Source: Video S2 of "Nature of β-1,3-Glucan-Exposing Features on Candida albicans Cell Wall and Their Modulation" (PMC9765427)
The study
The authors examine where the immune-stimulating polysaccharide β-1,3-glucan is exposed on the surface of the fungus Candida albicans, how growth with lactate and certain fungal regulators affect this exposure, and how it bears on interactions with immune cells and on virulence.

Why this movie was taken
It is one of the example movies from live imaging of mouse bone marrow-derived macrophages mixed with C. albicans SC5314 (wild type) at one macrophage to three yeast. Yeast were grown in glucose, with or without lactate; which applies here is not stated. The figure legend says the yeast were fixed and washed first. Imaging is differential interference contrast (DIC) in a single grey panel, with no fluorescent marker; the yeast were deliberately left unstained. The experiments were filmed at 5-s intervals for 60 min. The caption calls this a 33-s video, without saying whether that is playback or real time. No clock or scale bar is visible in the supplied frames.

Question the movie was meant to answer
Where on a yeast cell does a macrophage first attach, if it does, and what happens to that cell afterwards?

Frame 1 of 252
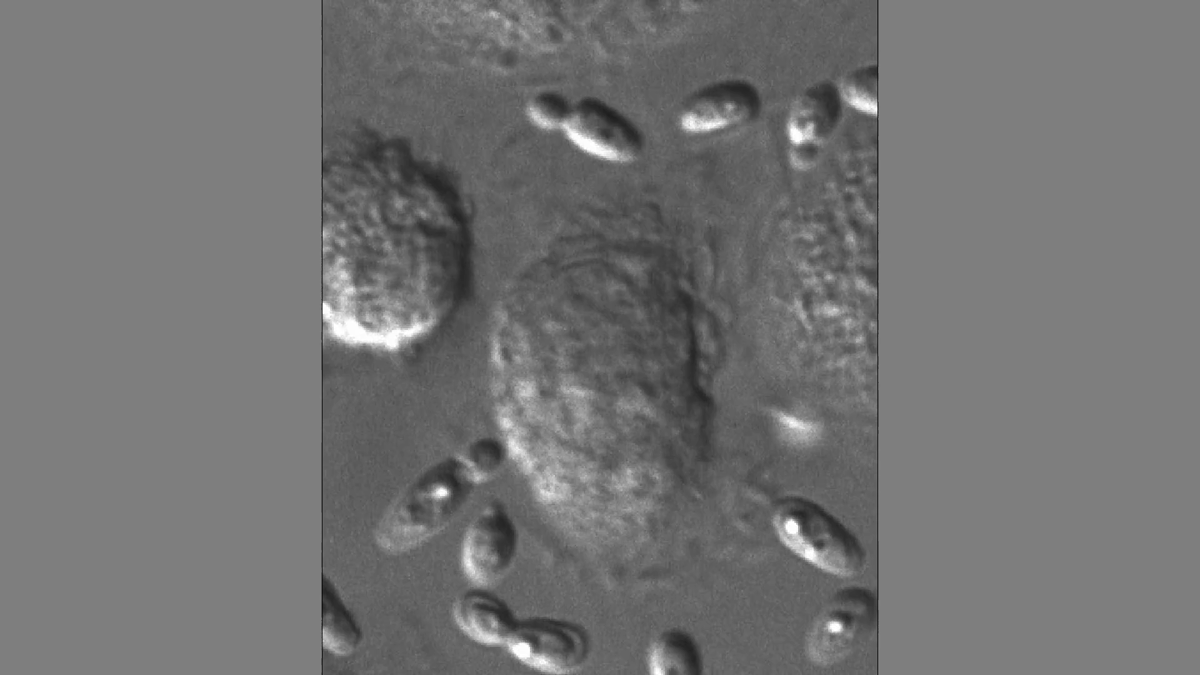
Mouse bone marrow-derived macrophages are sharing a dish with *Candida albicans* yeast, which they can recognise, bind and engulf. From other work, the yeast wall carries an inner β-1,3-glucan layer largely masked by outer mannan, with exposure often concentrated at bud necks and division scars. Macrophage Dectin-1 binds exposed glucan and signals through Syk to drive actin-based phagocytosis, while other receptors read mannan. The experiment asks whether first contact falls at particular sites on the yeast and whether uptake follows. Because the legend says the yeast were fixed, they should neither bud further nor form hyphae, so any later displacement should come from macrophage pulling or passive drift.

At the start, the central macrophage is broad and spread, with thin folds along its upper and far margins that are probably actin-driven membrane ruffles; one frame cannot show whether they are moving. Its neighbour to the left is rounder and taller, with a rough surface, so the macrophages differ in how far they have spread. Several yeast still carry buds, preserving mother, daughter and neck as alternative contact sites. Most lie free, but one bud sits at or very near the central macrophage's lower edge. Binding there is unproven, and no engulfment is evident.

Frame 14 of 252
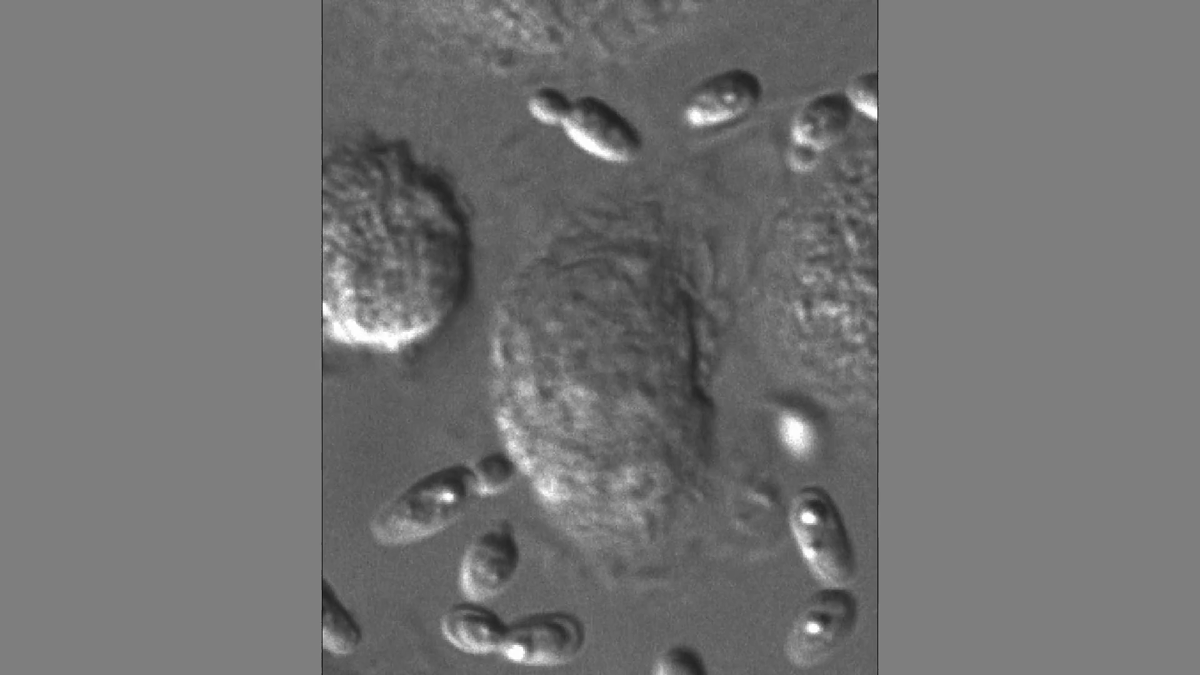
The central macrophage still engulfs nothing, but one budded yeast now presses its bud against the macrophage's lower left margin. The bud has slid a little along that edge while its mother swung slightly, so the pair meets the cell daughter-first. This is the likeliest first-contact candidate, but it does not yet show attachment. A second candidate lies at the opposite lower corner, where a thin flap of the macrophage reaches toward one end of a budless yeast; that yeast has turned steeply until its far end nearly touches its neighbour. Yeast well away from any macrophage have shifted too, so drift, Brownian rocking or flow can explain these movements without any macrophage pull.

The macrophage's body and main folds hold their place, and no cup rises around the bud. If receptors are engaging wall sugars there, actin has not visibly reshaped the membrane. Near the macrophage on the right, a second budded yeast has pivoted while its bud stayed almost fixed, which might reflect tethering at the bud or just uneven drift. Real binding should hold the bud in place while free yeast keep moving.

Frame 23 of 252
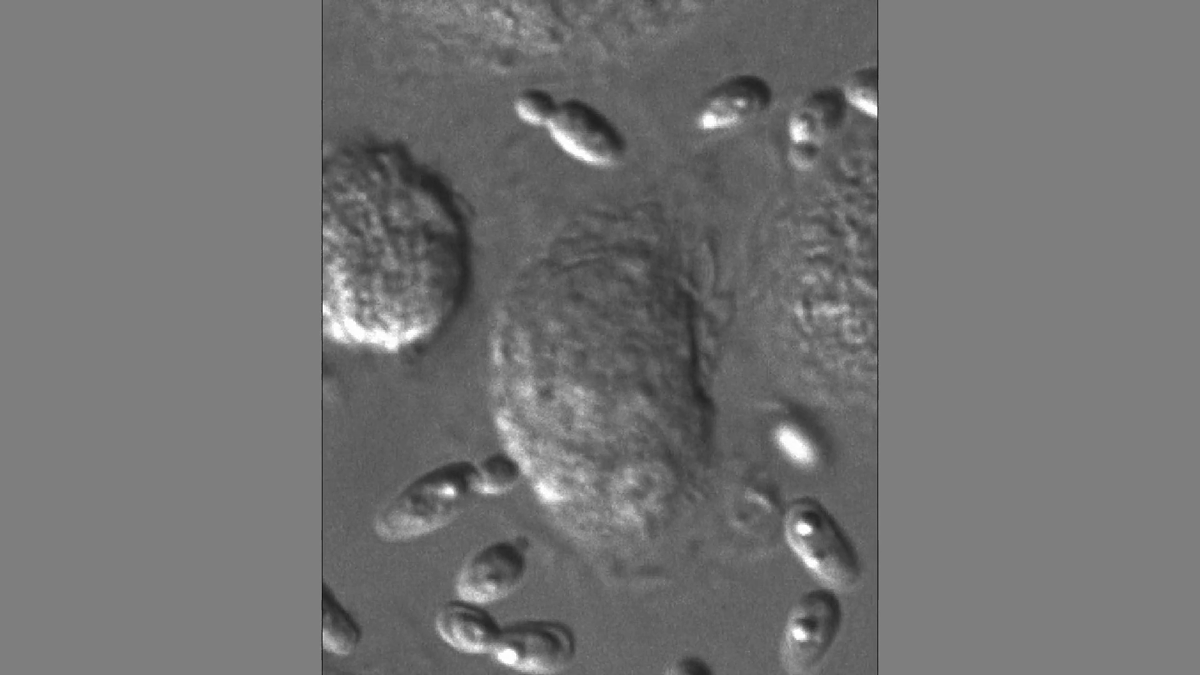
The central macrophage is actively reworking its membrane, and one of the reworked places lies beside a yeast. The thin flap at its lower right corner has raised a sharper fold whose tip comes to, or very near, the end of the budless yeast there. The fold could be a response to touch or an ordinary ruffle that happens to face the cell; it does not wrap it. Farther up the right margin, thin folds have opened into a clearer loop with a small rounded lobe below it, and no yeast lies in those, so ruffling here clearly does not need a target. Both are probably actin-driven, which answers the first note's question of whether the folds move.

At the lower left margin, the bud still abuts the macrophage. The bud and its mother have shifted only slightly toward it, while the free pair near the top has drifted much farther and the small-budded yeast nearby has rotated. This relative stillness is what early receptor binding at the bud would produce, although resting on the dish could also restrain the pair. No cup has formed, so attachment is now more plausible but uptake has not visibly begun. Beside the right-hand macrophage, the other bud again moves less than its mother, modestly strengthening the tethering idea.

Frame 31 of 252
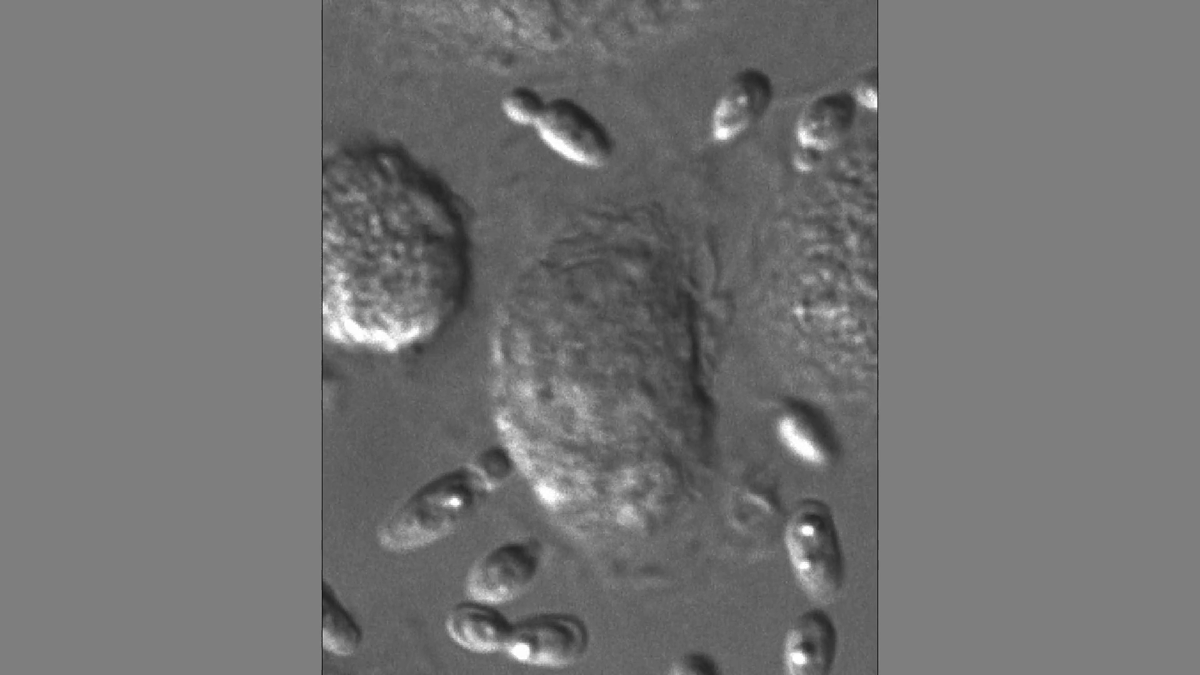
The macrophage has still not committed to uptake, but the lower left bud remains a plausible loose contact. The bud has slid a short way up the macrophage's edge while its mother swung the other way by about twice as much, so the pair turned about a point near the bud neck. A rigid grip on the bud should have held it still; a weak or flexible link at bud or neck would allow this small slide, and so would simple jostling, because the free pair near the top drifts at least as far. No cup rises around the bud.

The ruffles along the right margin persist with only small changes in outline, and the fold in the lower right flap stays raised beside its budless yeast without advancing over it. That yeast rotates while its near end stays close to the fold, so contact there is possible but uptake is not under way. Beside the right-hand macrophage, the bud again shifts less than its mother. That repeated pattern keeps this bud a tethering candidate, though friction could produce it too.

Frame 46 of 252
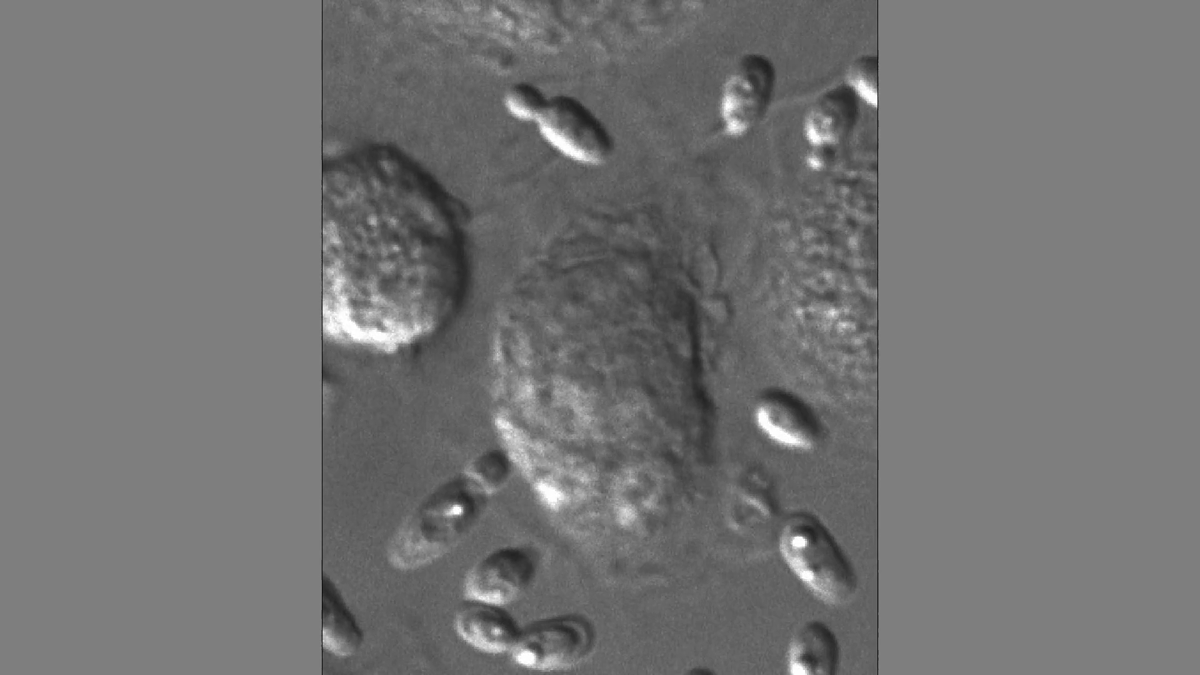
The balance of evidence on tethering now favours the lower left bud over the one on the right. At the central macrophage's lower left margin, the bud stays nearly in place while the far end of its mother swings several times farther, steepening the pair. Pivoting near the bud is what a flexible receptor link to bud or neck wall sugars would allow. The free pair near the top also barely moves, however, so friction or settling remains possible. Beside the right-hand macrophage, the bud now shifts more than its mother, weakening the earlier tethering case.

No phagocytic cup is visible, but thin membrane reaches two other yeast. The fold in the macrophage's lower right flap again comes to the end of its budless yeast, and a fine strand now leads up to the flank of the mother in the pair near the top, probably a filopodium or retraction fibre. Neither visibly pulls. Fine strands also reach the budless yeast at upper right, which tilts without being drawn in. Along the right margin the loop and lobe become clearer. The lone yeast beyond them, blurred at the start, has come into sharp focus, so it has probably just sunk from suspension onto the focal plane; late arrival limits how long it could have been sampled.

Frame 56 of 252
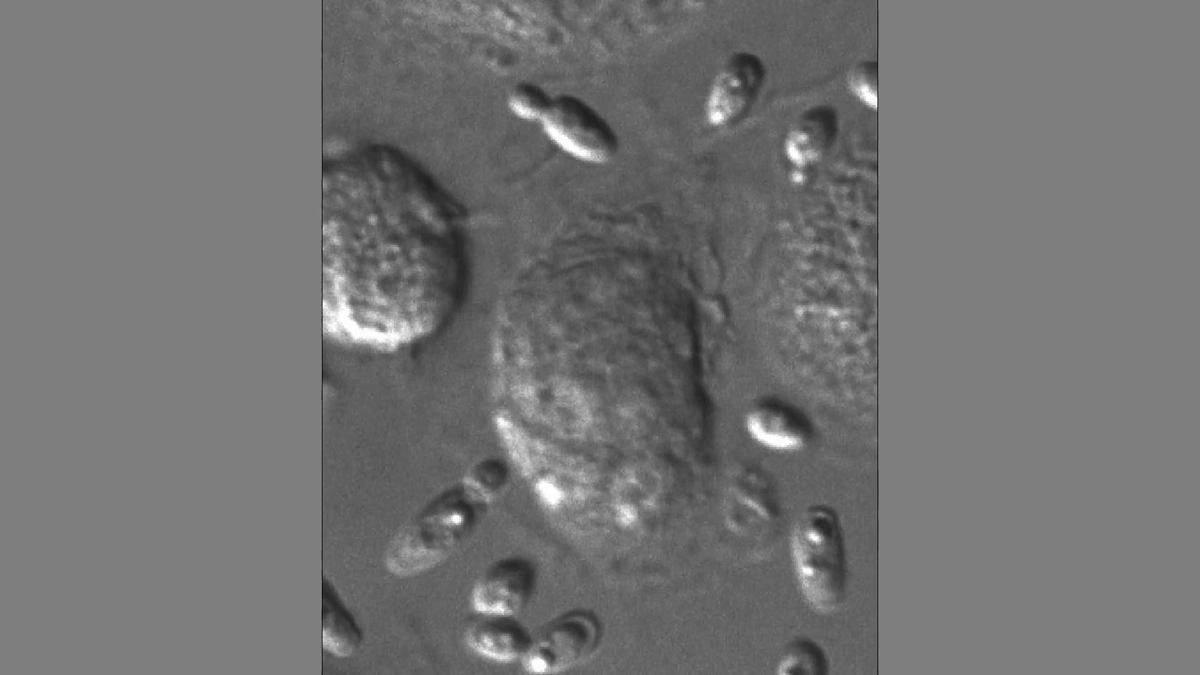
The macrophages are still only in loose contact with the yeast, and no candidate now behaves like a firm anchor. At the central macrophage's lower left margin, bud and mother slide together a short way down and slightly outward, so the previous note's pivot about the bud does not persist. The bud remains at or very near the edge, perhaps with a sliver of space. Weak, mobile receptor binding is still possible, but simple proximity explains this as well, and no cup forms.

At the lower right corner, the budless yeast swings nearly upright and its end comes off the tip of the macrophage's raised fold, which stays up without following it. Any touch there was too weak to hold the cell. Beside the right-hand macrophage, the budded yeast travels farther, with bud and mother moving almost equally along the macrophage's upper left border. That argues further against a fixed tether at its bud, although rolling on mobile receptors cannot be excluded. The lone yeast below it turns flatter and edges toward the central macrophage without touching. The loop and lobe on the right margin persist with only slight reshaping.

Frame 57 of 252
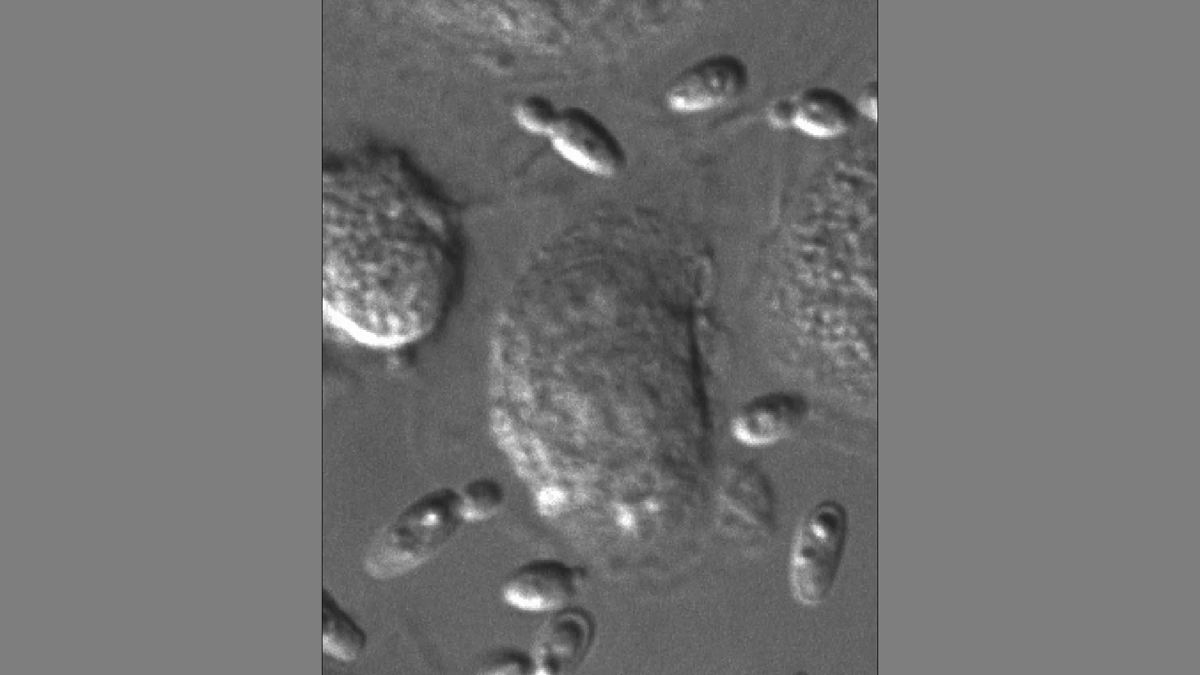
The recording skips here, so the events that separated yeast from macrophage were not filmed. Between these two neighbouring frames the fine texture of all four macrophages changes at once, without the cells shifting, by as much as it otherwise changes over roughly 40 to 55 frames. Flow could move yeast but would not rearrange every macrophage's interior, so a gap in filming is the best explanation. The yeast displacements across it therefore say little about speed or cause.

After the gap, the bud at the central macrophage's lower left sits clear of the thick cell body, with mother and bud shifted outward, so any binding there did not last. Beside the right-hand macrophage, the budded yeast has turned about a quarter, its bud now pointing away, which argues against a fixed tether at that bud. The small-budded yeast now lies below the central macrophage, its bud near the margin of the thin lower membrane without clear contact. The raised fold at the lower right has flattened and its former yeast neighbour lies clear of it. The ruffle loop has narrowed and its lobe flattened, as continuing actin turnover over the missing time would produce. No cup encloses a yeast.

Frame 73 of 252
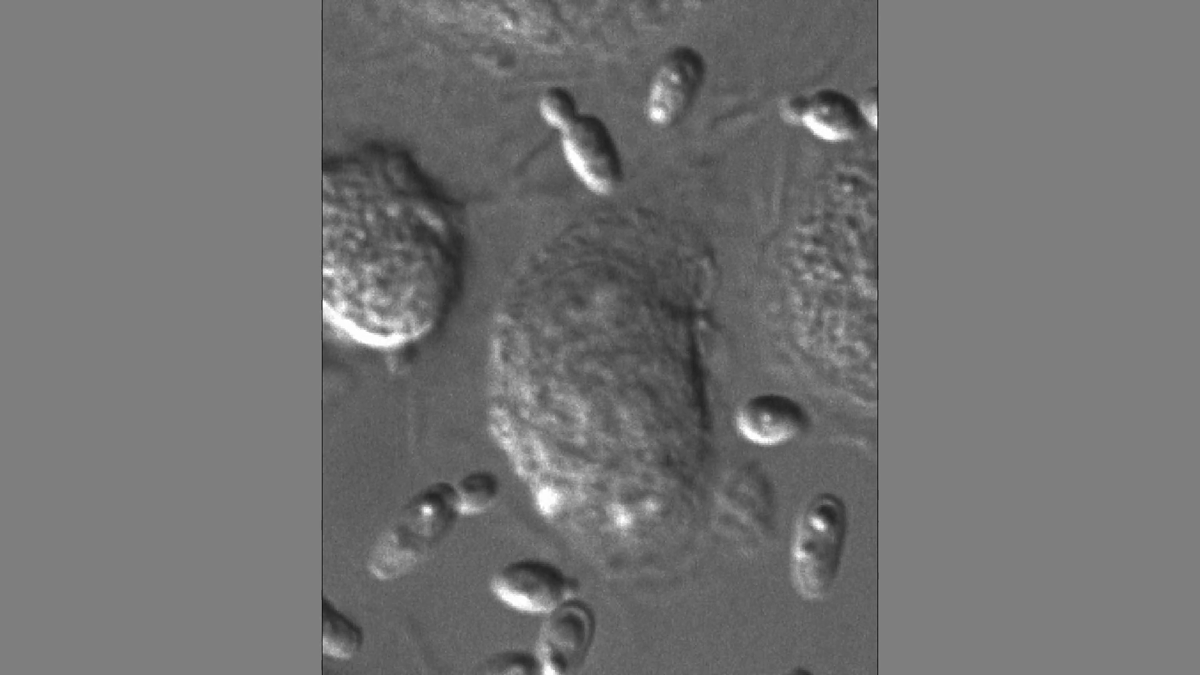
The yeast return to slow, gradual drift and the macrophages have still captured none. The free pair near the top steadily steepens until the mother's far end, opposite the bud, points at the central macrophage's upper margin across a narrower gap. If contact follows, it would be mother-pole first. The pair is not quite untouched, because a fine strand, probably a filopodium or retraction fibre, ends at its flank near the bud neck. The strand keeps its place while the pair swings across it, so it does not visibly pull or turn the yeast. The distant budless yeast rotates in the opposite sense over the same frames, which fits independent rocking better than one shared current.

The former candidate at the lower left stays clear of the thick cell edge, which strengthens the view that any binding there was brief. The small-budded yeast below slides slightly away. Beside the right-hand macrophage, the budded yeast shifts only a little, so weak contact through its mother remains possible.

The central macrophage's crease sharpens into a short cross-fold beside its narrow ruffle loop, while folds in its lower-right flap soften, probably through continuing actin turnover; neither change engages a yeast.

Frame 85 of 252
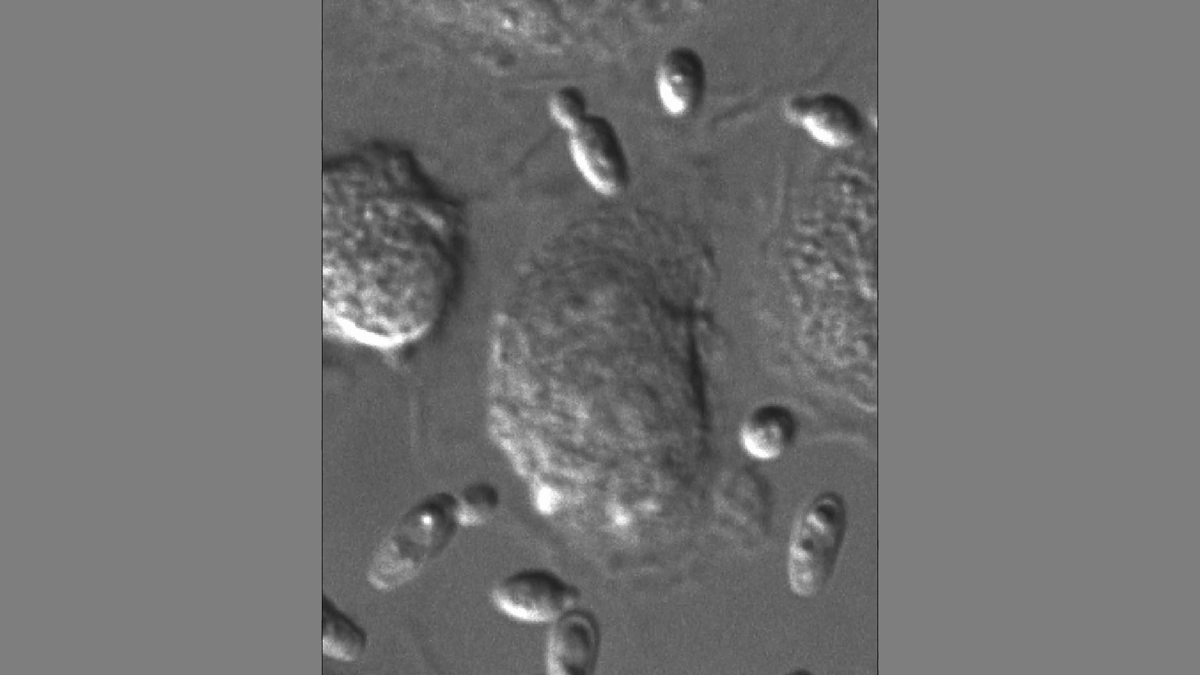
The macrophages still capture no yeast, and the approach that looked most promising stalls. The mother of the free pair near the top keeps its far pole just outside the central macrophage's upper margin, while mother and bud shift sideways together only slightly. No protrusion or cup rises to meet that pole, so proximity alone has not led to visible binding.

The lone yeast on the macrophage's right gradually turns from an oval to a nearly round, end-on profile, still clear of the edge. For a fixed cell this means tipping, not a change of shape. Both budded yeast below slide a little in the same direction, away from the macrophage, which fits shared drift and further argues against a tether on the former lower-left candidate.

The macrophage's narrow loop fades to a thin edge, while its cross-fold persists and its lower-right flap gathers into a more compact fold. Local actin turnover probably continues, without committing membrane to uptake.

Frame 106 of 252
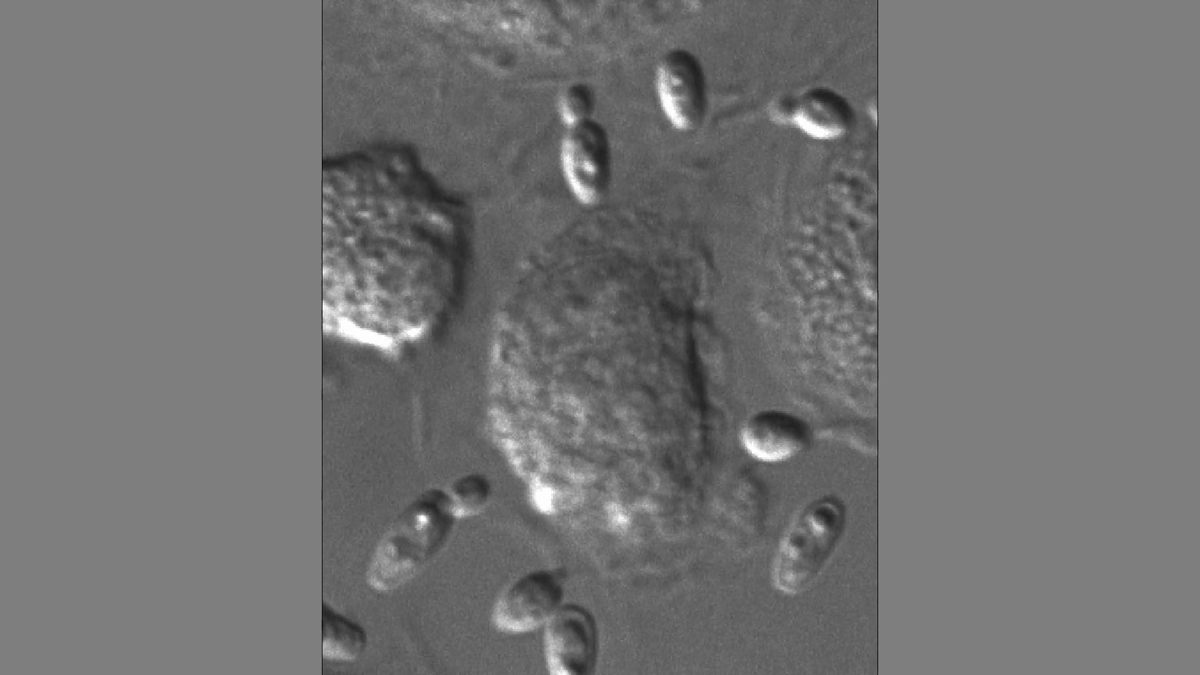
The macrophages still have not engulfed a yeast, but two possible contacts now come closer at the central cell. The free pair near the top turns gradually until the mother's far pole sits at or just outside the macrophage's upper margin, while its bud swings the other way. Such turning about the pair's own middle suggests drift more than pulling, and no cup rises to meet the pole. Below, the small-budded yeast rotates fairly early in the interval and then holds, its bud now aimed at the thin lower membrane. That could bring exposed neck glucan within reach of Dectin-1, but binding is not shown.

The lone yeast to the right tips back from end-on to oval. Its outer end now lies next to a fine strand leading to the right-hand macrophage, possibly a filopodium or retraction fibre, yet the yeast is not drawn along it. The former lower-left candidate shifts only slightly, still clear of the edge. The central macrophage's cross-fold and crease persist, so its cortex is not visibly reorganising toward either approaching yeast.

